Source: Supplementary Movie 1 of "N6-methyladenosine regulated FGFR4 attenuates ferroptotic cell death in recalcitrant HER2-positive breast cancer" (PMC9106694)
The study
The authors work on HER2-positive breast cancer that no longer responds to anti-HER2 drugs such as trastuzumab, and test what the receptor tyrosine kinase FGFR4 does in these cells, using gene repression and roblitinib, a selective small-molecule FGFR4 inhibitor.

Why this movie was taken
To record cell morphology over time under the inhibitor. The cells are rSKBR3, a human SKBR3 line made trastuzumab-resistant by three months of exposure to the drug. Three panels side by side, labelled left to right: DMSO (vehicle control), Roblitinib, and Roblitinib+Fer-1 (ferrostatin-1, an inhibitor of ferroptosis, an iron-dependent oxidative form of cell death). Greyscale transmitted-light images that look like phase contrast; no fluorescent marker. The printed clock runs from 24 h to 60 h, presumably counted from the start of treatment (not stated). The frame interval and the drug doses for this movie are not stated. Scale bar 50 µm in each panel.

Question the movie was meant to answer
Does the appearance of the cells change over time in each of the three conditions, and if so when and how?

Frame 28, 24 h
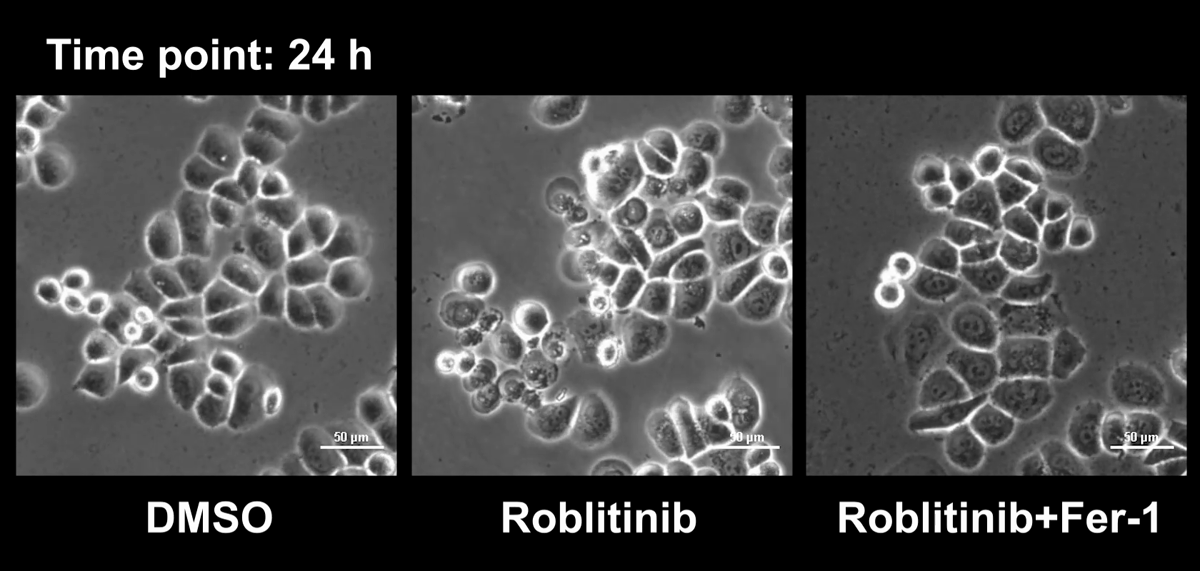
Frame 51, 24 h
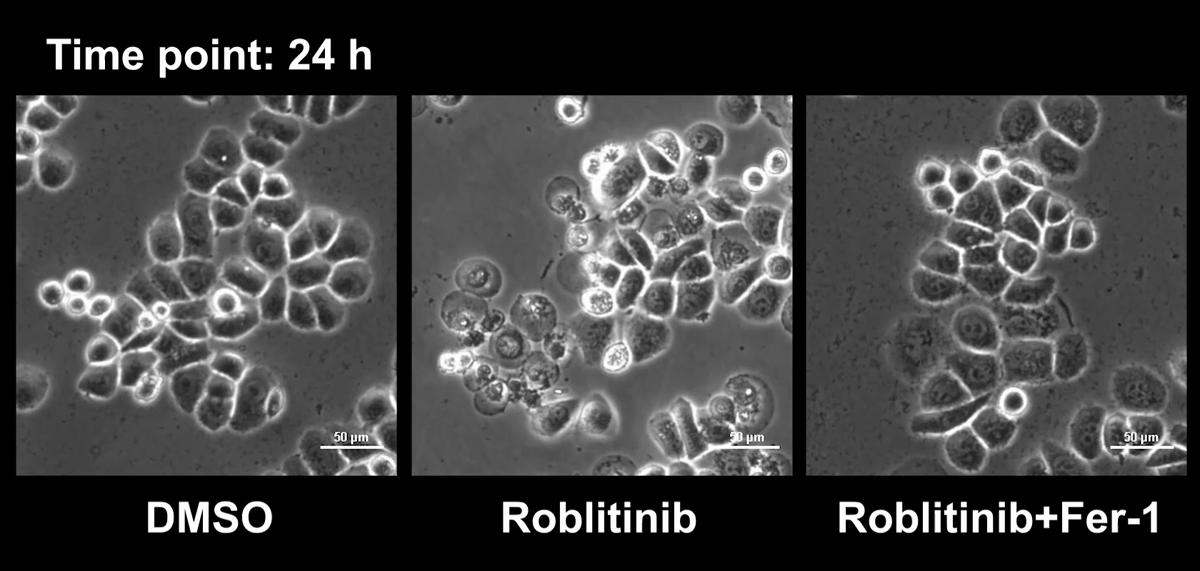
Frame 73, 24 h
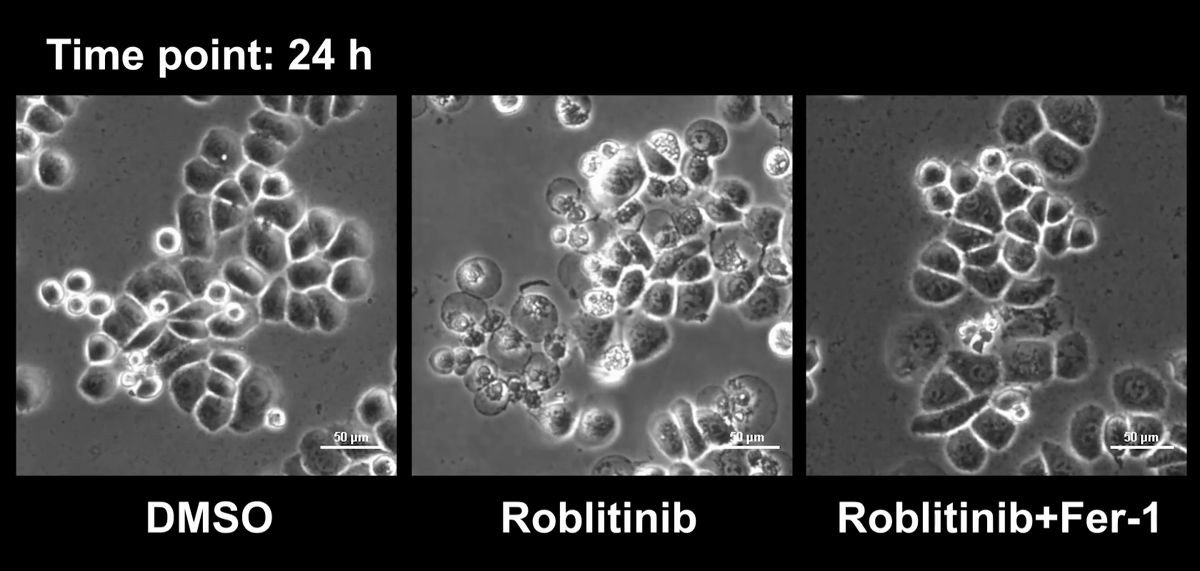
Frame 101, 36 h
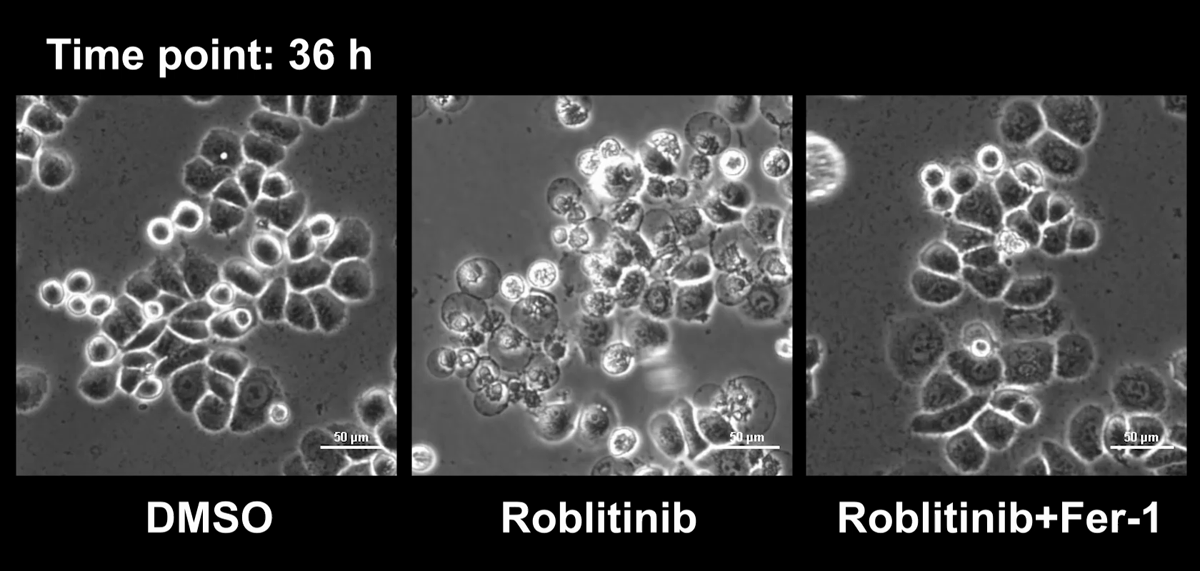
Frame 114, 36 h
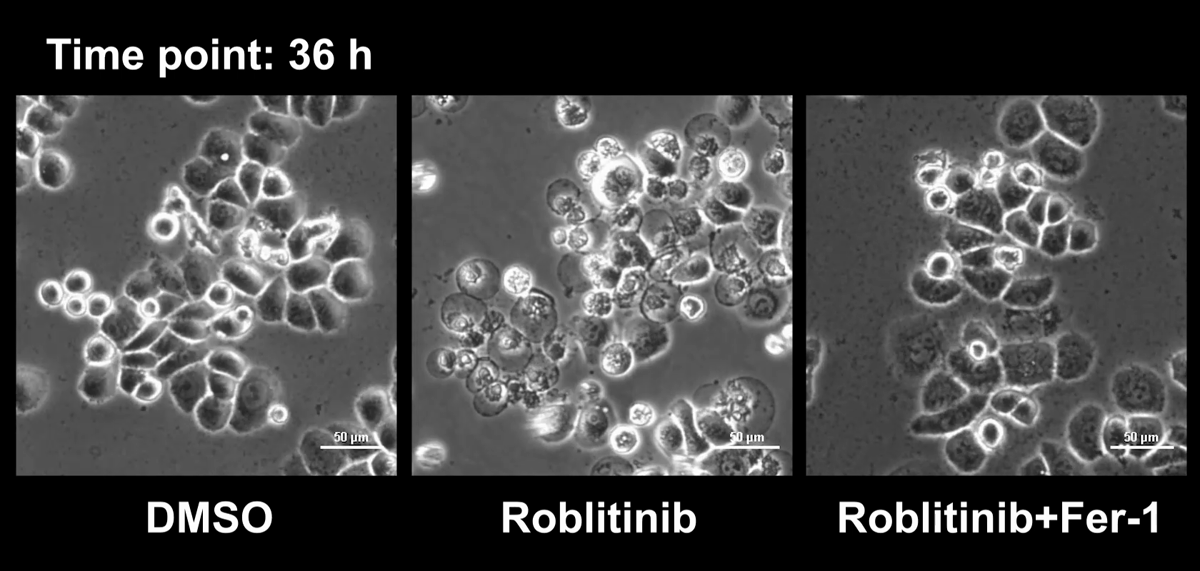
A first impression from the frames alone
The longest-lived survivor is a large, apparently binucleate cell formed when a border was lost. Seen: two adjoining cells lose their shared border early and one outline encloses what look like two nuclei. The body later rounds, keeps a thick bright halo to the end and is not seen to divide, while most neighbours become ghosts. Inference: fusion, failed cytokinesis or overlap may have made a large cell with a lower surface-to-volume ratio or more antioxidant reserve; it may also be arrested in mitosis or merely delayed. This is a single cell.

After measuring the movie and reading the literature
Two neighbouring cancer cells merge, without shown survival benefit
Under an FGFR4-blocking drug, two neighbouring breast cancer cells appear to join into one cell with two nuclei that stays intact longer than its near neighbours, but this is one cell, a similar merger is seen once with the death-blocking drug added, and nothing shows that merging protects.

What cannot be shown comes first: this is one cell without membrane, nuclear or viability marker, so fusion is inferred and protection is untested.

At the top of the large roblitinib island two cells begin as separate, phase-bright neighbours. Over about five frames, some 30-45 minutes by the printed clock, the bright line between them disappears. Its peak brightness falls from 245 at frame 13 to 118 at frame 17, while another border of the same cell does not change. Two nuclei with nucleoli then lie side by side inside one outline. They crowd together, and the combined body contracts as a unit late in the movie. The first reader's border loss is therefore real.

Is it fusion? A second event helps. In the roblitinib+ferrostatin-1 panel an elongated cell and a small neighbour lose their border between frames 233 and 234 and stay joined to the end, while a nearby border persists. In sampled frames the elongated cell is separate at frame 1, and its partner appears to descend from another cell that divided at about frames 55-62. That makes a leftover division bridge unlikely in this case. Weaknesses: the step was abrupt, the border between the supposed sisters also dimmed for a time, and two nuclei were not clearly resolved afterwards. So I count two mergers, one with a readable lineage. One event with ferrostatin-1 suggests that ongoing ferroptosis is not required, but cannot prove it. None was found in vehicle, but my detector was poor, and none was clear in the three other movies, sampled coarsely.

The survival claim is weaker. The merged body keeps its halo at frame 281 when most neighbours are ghosts, but at least three unmerged cells in the panel have not ghosted either. From about frame 210 it shrinks and its interior becomes nearly as static as a ghost over an hour. It still changes over longer times, and live control cells can score as static, so neither life nor death is established. One large cell in the lower right became a wide ghost by frame 70, so bulk alone did not save it. Published work on breast polyploid giant cells, SKBR3 included, reports response to ferroptosis inducers and higher ROS (PMC10739852), opposite to the suggested antioxidant reserve.

The source paper uses the movie only for morphology before death; the passages read, Fig. 5 and Supplementary Fig. 6 do not mention merged cells. Tumour cell fusion is a known phenomenon. My verdict: a probable homotypic merger, a new example of a known kind, with no evidence that it protects. Two-colour mixing with nuclear reporters in all three conditions, then SYTOX entry in fused and unfused cells, would decide it.

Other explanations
1. Reopened bridge between sister cells: about 20%. For: the pair adjoins and its birth is unseen. Against: a full-width bright border at f1-13; the Fer-1 pair appears to be of different recorded lineage.
2. Overlap, or one cell engulfing the other: about 20%. For: A is rounded and phase-thick and B spreads beside it; f97-104 shows a transient crescent and dark inclusion. Against: nuclei lie side by side at one focus with no inner ring at f19-48.
3. Border merely dims because cells flatten before dying: about 5%. For: nearby cells lose bright borders at f13-29 as they ghost. Against: this pair does not ghost and its outer border stays bright.
4. Mitotic arrest as the reason for rounding: about 5%. Against: nucleoli visible at f19-48 and no plate seen.
5. Large size or antioxidant reserve protects: about 5%. Against: 1 large cell ghosted early; PMC10739852 reports polyploid breast cells, SKBR3 included, responding to ferroptosis inducers, with higher ROS.
6. Splice or focus artefact: under 2%. The change is local and progressive.

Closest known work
Nearest opened: PMC10739852 (passages): breast polyploid giant cells, including SKBR3, respond to ferroptosis inducers and have higher ROS. Same parental line and death mode; differs in that those cells were not shown arising by fusion in the passages read, and roblitinib was not the agent. It argues against protection. What is left as new is only a filmed probable homotypic merger in trastuzumab-resistant SKBR3, 2 events.
Not opened, abstract openings only: PMC2913965 (doxorubicin-induced fusion and heterokaryons in MCF-7); PMC8198754 and PMC3646822 (spontaneous fusion of breast cancer cells with other cell types); PMC9172076 (ovarian polyploid giant cells and fusion under stress); PMC11269155 and PMC10870057 (reviews listing fusion as a route to giant cells).
Searches for fusion plus ferroptosis and for SK-BR-3 homotypic fusion found no direct match, limited to open titles and abstracts.

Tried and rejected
Automated border-loss detector: hundreds of candidates, mostly moving edges. The first version missed the Fer-1 case; the second ranked the known events 61st (Fer-1) and 66th and 110th (roblitinib). Only the top 14 DMSO and 9 Fer-1 candidates were viewed, so no rate can be given and absence in DMSO is not shown.
Texture persistence as a viability test: the automatic core finder jumped to a ghost after f210 and was redone with hand positions; live DMSO cells score as high as ghosts and the one-frame version did not separate them, so it was rejected as a death test.
Binucleate versus mononucleate survival: cannot be run with 1 merged cell in the panel.

